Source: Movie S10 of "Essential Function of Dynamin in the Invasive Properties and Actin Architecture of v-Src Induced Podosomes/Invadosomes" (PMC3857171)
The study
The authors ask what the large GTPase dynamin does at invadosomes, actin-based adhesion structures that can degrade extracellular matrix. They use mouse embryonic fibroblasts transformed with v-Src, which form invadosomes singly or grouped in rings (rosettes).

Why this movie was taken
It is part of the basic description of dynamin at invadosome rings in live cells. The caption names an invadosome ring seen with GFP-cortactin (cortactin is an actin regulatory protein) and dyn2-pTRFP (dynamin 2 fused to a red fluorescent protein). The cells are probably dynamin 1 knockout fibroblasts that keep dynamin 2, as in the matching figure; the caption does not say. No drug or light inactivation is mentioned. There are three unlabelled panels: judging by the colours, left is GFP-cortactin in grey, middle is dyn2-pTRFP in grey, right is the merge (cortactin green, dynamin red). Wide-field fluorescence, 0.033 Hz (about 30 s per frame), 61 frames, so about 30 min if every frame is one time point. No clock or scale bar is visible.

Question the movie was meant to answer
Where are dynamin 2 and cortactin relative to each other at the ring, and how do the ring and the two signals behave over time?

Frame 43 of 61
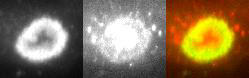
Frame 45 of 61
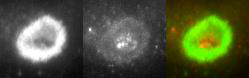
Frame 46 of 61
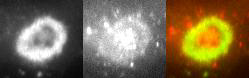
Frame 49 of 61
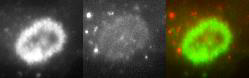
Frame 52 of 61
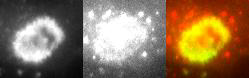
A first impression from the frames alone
Dynamin 2 forms a small annulus around an inner cortactin island, breaks up, and the island persists. Seen: at frame 47 dynamin 2 forms a ring with a dim core that overlies a compact cortactin island, plus a brighter lobe to its lower left. By note 13 it is broken clusters beside the island at frame 48, and it is nearly gone at frame 49. The cortactin island stays at nearly the same place through frames 49-50 and later. Known: dynamin can act on membrane and can bind cortactin, and ring-like dynamin has been discussed around actin cores. Inference: this may be a transient dynamin-rich membrane collar, such as an endocytic cluster or invagination, formed as a new inner invadosome cluster is established and not needed to maintain it. The core-shell pattern shows that interior dynamin is not simply rim blur or bleed-through. It occurs clearly only once, and a defocused vesicle can also look like a ring.

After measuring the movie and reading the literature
One-frame dynamin ring around an inner cortactin spot
In one frame of one cell, the membrane-cutting protein dynamin 2 forms a ring around a small cortactin spot inside an invadosome ring, but the pattern does not clearly recur and its cause cannot be settled from this movie.

An invadosome rosette is a ring of actin-rich adhesions. Cortactin marks it, and at times a small cortactin spot stands in its hollow centre. The first reader saw dynamin 2 form a collar round such a spot, then break up while the spot survived.

Said first: the collar is one event in one cell. It is closed in 1 of 15 sightings of inner spots, and the tests its mechanism needs (depth, a membrane or clathrin marker, faster imaging) cannot be run here.

What is seen is real in frame 47. A dim dynamin centre (about 214) has brighter signal in all eight sectors (242-254), within 2 px of the cortactin spot. Red and green are opposed locally (r = -0.52), and still opposed (-0.40) once the overall centre-to-rim gradient is removed, lower than all time-shuffled pairings. Panels are registered, so bleed-through is excluded. Much of the collar is clipped white. Frame 48 has an arc on one side; frame 49 nothing ring-like, and rim-normalised interior signal falls. The spot lasts to frame 53 but shifts about 6 px between 47 and 49.

I first took the collar for a general rule, with dynamin filling every cortactin-poor gap. That did not hold: raw anticorrelation appears in 54 of 56 frames, but only 34 of 56 remain negative after removing the gradient, averaging -0.05. What stays is broader: dynamin is commonly enriched in the interior, and in frame 47 (partly in 48) it is low on the spot. The simplest account is a burst of this interior dynamin around an island (about 50%). Why it is excluded is untested, and in frames 49-51 island and gap are present with little dynamin.

Vesicles are the main rival (about 30%). A C-shaped dynamin object lies outside the ring in frame 18, frame 47 red is blurrier than frames 45 and 49, and ring-like scores also arise between vesicles. A collar tied to spot formation (about 18%) is weakened by islands in frames 26-41, whose dips lie within random interior positions; the pooled effect is p = 0.007 with frames 47-48 but 0.085 without. Movies S2, S9 and S1 show no clear repeat but barely test it.

The paper reports inner-edge dynamin, and Fig 1C shows this cell with interior dynamin clusters, not this annulus. PMC7070051 reports dynamin 2 at the ring round forming podosome cores. What is left as new is one brief sighting in a rosette.

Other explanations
(a) Chance arrangement, clustering or defocus of dynamin vesicles over the cavity, about 30%. For: C-shaped red object about 8 px wide in frame 18; red in frame 47 less sharp than in 45 or 49 (0.035 vs 0.057, 0.048); large bright bodies in the S2 cavity; similar ring scores between vesicles in frames 60, 36, 11, 52. Against: the dim core matches the island of that same frame.
(b) Ventral dynamin collar linked to island formation, about 18%. For: closed ring in 47, arc in 48, dips at the 98th and 100th percentile of in-cavity positions. Against: islands in frames 26-41 have dips of -0.02 to +0.09 (44th-87th percentile); pooled p = 0.007 with frames 47-48 but 0.085 without; 1 of 15 sightings closed. Needed and not possible here: z-stack, membrane or clathrin marker, faster imaging, many islands aligned to onset.
(c) Bleed-through or rim blur, about 2%: red is lowest where the island is green.

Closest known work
Nearest opened: PMC7070051 (passages). BIN1 and dynamin 2 enrich at the podosome ring around the F-actin core as the podosome forms, with membrane invagination and integrin endocytosis. Same: dynamin 2 around an actin core. Different: single podosomes on a viscous RGD membrane with perturbations. Left as new: only one brief ring round a cortactin island inside a v-Src rosette.
PMC3857171 (source, opened): inner-edge and interior dynamin, no island annulus.
PMC5773524 (abstract only): an invadosome-associated compartment distinct from core and ring; no dynamin in the abstract.
Belt-like dynamin 2 at neuromuscular podosomes is recalled only; searches did not return it.

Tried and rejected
Channel misregistration: rejected. Bleed-through: rejected by sign. Repeated frames: consecutive frames all differ. Display scaling as sole cause of the loss: rejected by rim-normalised values. General rule that dynamin fills cortactin-poor gaps: not upheld after removing the radial gradient (34 of 56 frames negative, mean -0.05). Recurrence around other islands: weak, not significant without 47-48, though the same measurement picks out 47 and 48. Generic ring detector: not specific, it also scores gaps between vesicles and clusters in S2 and S9. Clipping in frames 28, 32, 52 and 53 would hide a ring, so absence there is weak evidence.

